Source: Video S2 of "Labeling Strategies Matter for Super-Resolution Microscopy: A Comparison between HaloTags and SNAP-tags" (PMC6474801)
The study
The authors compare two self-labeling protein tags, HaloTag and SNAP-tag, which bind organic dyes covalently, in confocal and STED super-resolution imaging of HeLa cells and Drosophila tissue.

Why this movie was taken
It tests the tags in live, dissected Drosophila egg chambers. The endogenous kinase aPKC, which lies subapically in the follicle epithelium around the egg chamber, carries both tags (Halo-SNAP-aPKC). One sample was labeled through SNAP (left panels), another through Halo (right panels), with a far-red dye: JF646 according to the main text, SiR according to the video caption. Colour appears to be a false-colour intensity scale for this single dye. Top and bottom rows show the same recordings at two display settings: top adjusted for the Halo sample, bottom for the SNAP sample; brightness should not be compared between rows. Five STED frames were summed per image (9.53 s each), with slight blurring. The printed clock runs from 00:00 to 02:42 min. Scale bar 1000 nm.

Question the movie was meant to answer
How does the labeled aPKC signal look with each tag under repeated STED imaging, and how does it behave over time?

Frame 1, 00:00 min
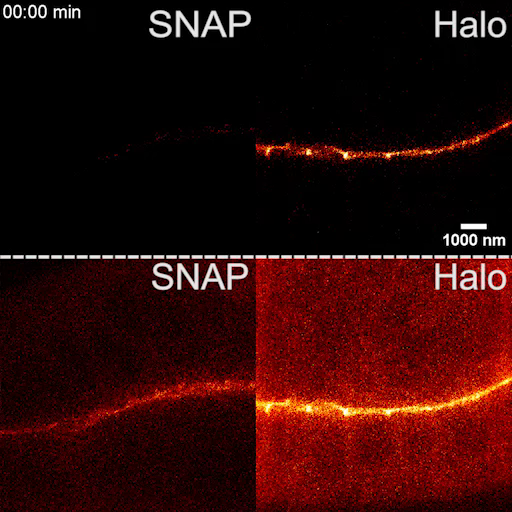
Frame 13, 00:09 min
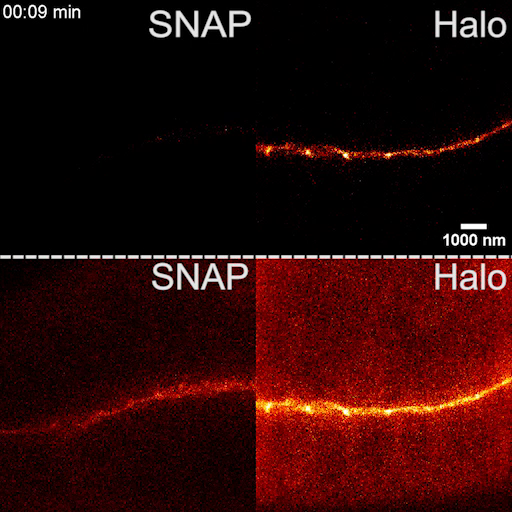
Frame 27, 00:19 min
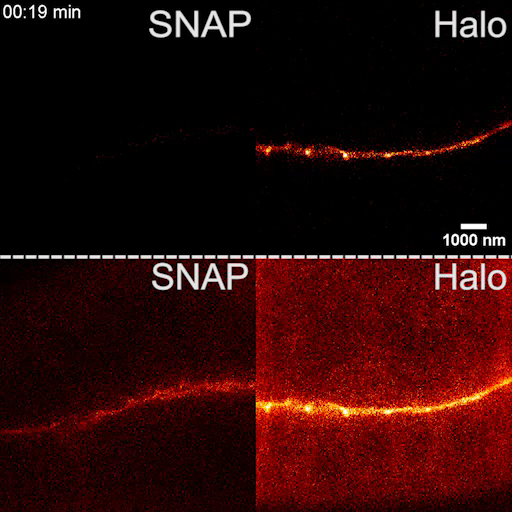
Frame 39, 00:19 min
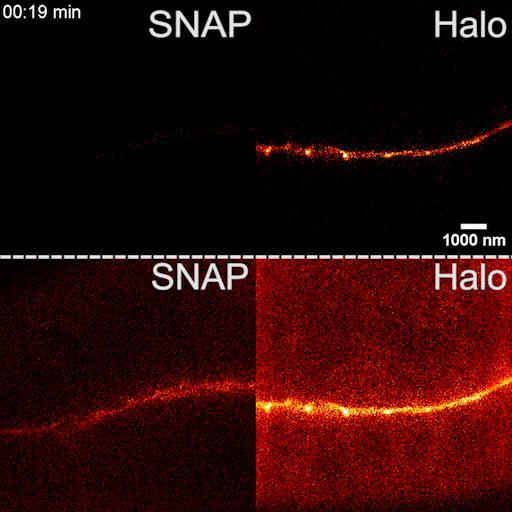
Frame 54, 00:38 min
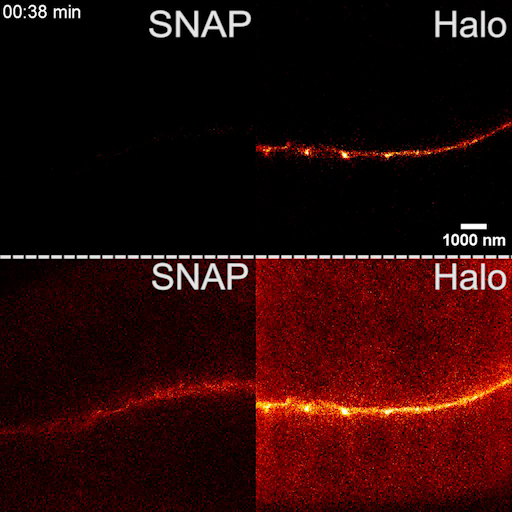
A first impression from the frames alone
The apical aPKC band looks scalloped: upper strands arch between foci that sit on the lower edge like pinning points. Seen: the second and third foci lie on the lower edge of the band. An upper strand arches from near the second focus down to the third in every exposure, and a second strand rises near the first focus and later bends toward the second. Inference: foci and arches may be one structure, with apical membrane bowing between sites where it is pinned or folded. The foci would then be attachment or fold-base points (junction, cortical actin node, or contact with the germline) and not free aPKC clusters. Alternative: two overlapping membranes in a tilted optical section, with foci where they cross. The notes treat foci and arch mostly as separate features.

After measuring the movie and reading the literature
Two arched aPKC strands between bright spots
In one live fly egg chamber, the line of the polarity protein aPKC is raised into two arches between three bright spots; the tops of neighbouring epithelial cells bulging between their borders could explain it, but the spots could not be matched to cell borders beyond chance.

Follicle cells form one layer around the germline, and aPKC coats the face they turn toward it. The first reader saw this coat as scalloped, with strands arching between foci that act as pinning points.

The key test of that idea came out null. If foci mark cell corners, they should lie over cell borders. Averaging the bright-contrast panel does reveal, below the band, dark ovals separated by brighter columns. But focus-to-column distance was no better than chance at any of five depths (p = 0.11-0.77). Four foci make a weak test, so this neither proves nor excludes borders. Membrane, junction and germline markers would be needed and do not exist here.

The arches themselves are real. The file holds 18 exposures. In 2 of 5 intervals between foci the upper edge stands about 370-390 nm above the line joining the foci, higher than the highest flat interval in 18 of 18 exposures each; the other three intervals reach 149-183 nm, about half the band's own width. A separate second ridge is resolved less often: 16, 11 and 8 of 18 exposures in three windows, against 0 and 1 in flat controls. One strand bends and rises by about 180 nm. But three intervals are flat beside an equally clear focus, and over the whole band the upper edge is not low at foci (p = 0.64). The band is arched in one place, not scalloped.

I favour ordinary anatomy at about 45%: rounded cell tops between apical corners. Fig. S4B shows a partly beaded apical line with radial lines in the epithelium. Against it stand the null test, columns that moved about half as far as the foci, cells that would be unusually small at the printed scale although the bar fits the Methods, a lower strand one dome does not explain, and a SNAP half without the edge rule. The main rival is a follicle and a germline membrane parting between contacts, which the labelled line inside the egg chamber in Fig. S4B allows; a tilted wavy sheet also remains.

The source passages read discuss brightness and bleaching; Figs 2, 3 and 4 add no account of the arches. Apical aPKC in follicle cells, aPKC clusters near junctions in gut cells and wavy soma-germline contacts are known. What is left is the live shape of two arches in one sample. The other movie is HeLa Golgi. Pinning is untested.

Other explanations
1. Two membranes, follicle apical and germline, meeting at foci (25%). For: two ridges about 250 nm apart; Fig. S4B shows a thin labelled line inside the egg chamber; soma-germline gaps broken by contacts are known by EM. Against: flat intervals have a focus without a gap; second ridge resolved in only 8-16 of 18 exposures. Untested: no germline marker.
2. Tilted section of a wavy apical sheet, folds or microvilli, foci as overlaps unrelated to junctions (20%). For: null column test; only the left part is broad. Against: foci are compact, stable and drift together. Untested: no z-stack.
3. aPKC clusters unrelated to the arches (10%). For: f4 has no arch on its right or left; upper-edge test p = 0.64. Against: both arches end at strong foci, but this is only two arches.
4. Noise, compression or repeated frames: rejected for the arches (18/18 exposures each).

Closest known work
Nearest: PMC2885938 (opened, passages): aPKC occupies the apical domain of follicle cells, with Baz and adherens junctions slightly more basal. Same tissue and protein; no arches, no live STED.
PMC9674336 (opened, passages): STED of Caco-2 and intestine; polarity proteins form 80-200 nm clusters in the junction region, aPKC-PAR6 at and apical of it. Same kind of foci; other tissue, no arches.
PMC9454453 (opened, passages): EM; main-body follicle cells have wavy apical surfaces and gaps broken by short contacts. Same geometry; no aPKC.
PMC13199287 (opened, passages): E-cadherin spot junctions to nurse cells, about 1 um apart, late stages, anterior follicle cells. Closest to pinning; aPKC not tested in passages read.
PMC6703713 (opened, passages): Cdc42 recruits Par6-aPKC apically; no scalloping in passages read.
Left as new: only the live, minute-scale shape of two aPKC arches ending at foci in one sample.

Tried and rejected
Repeated frames inflating n: reduced to 18 exposures. Drift: foci tracked and images registered. Foci low on the upper edge across the band: null, p = 0.64; lower edge p = 0.026 but confounded. Columns under foci: null at five depths (first run). Brightness against columns: r = 0.31, p = 0.13, best at a 3-6 px offset. Columns moving with tissue: only about half. SNAP as replicate: no edge rule. A check stopped with an error on its last third; edge results come from checks.

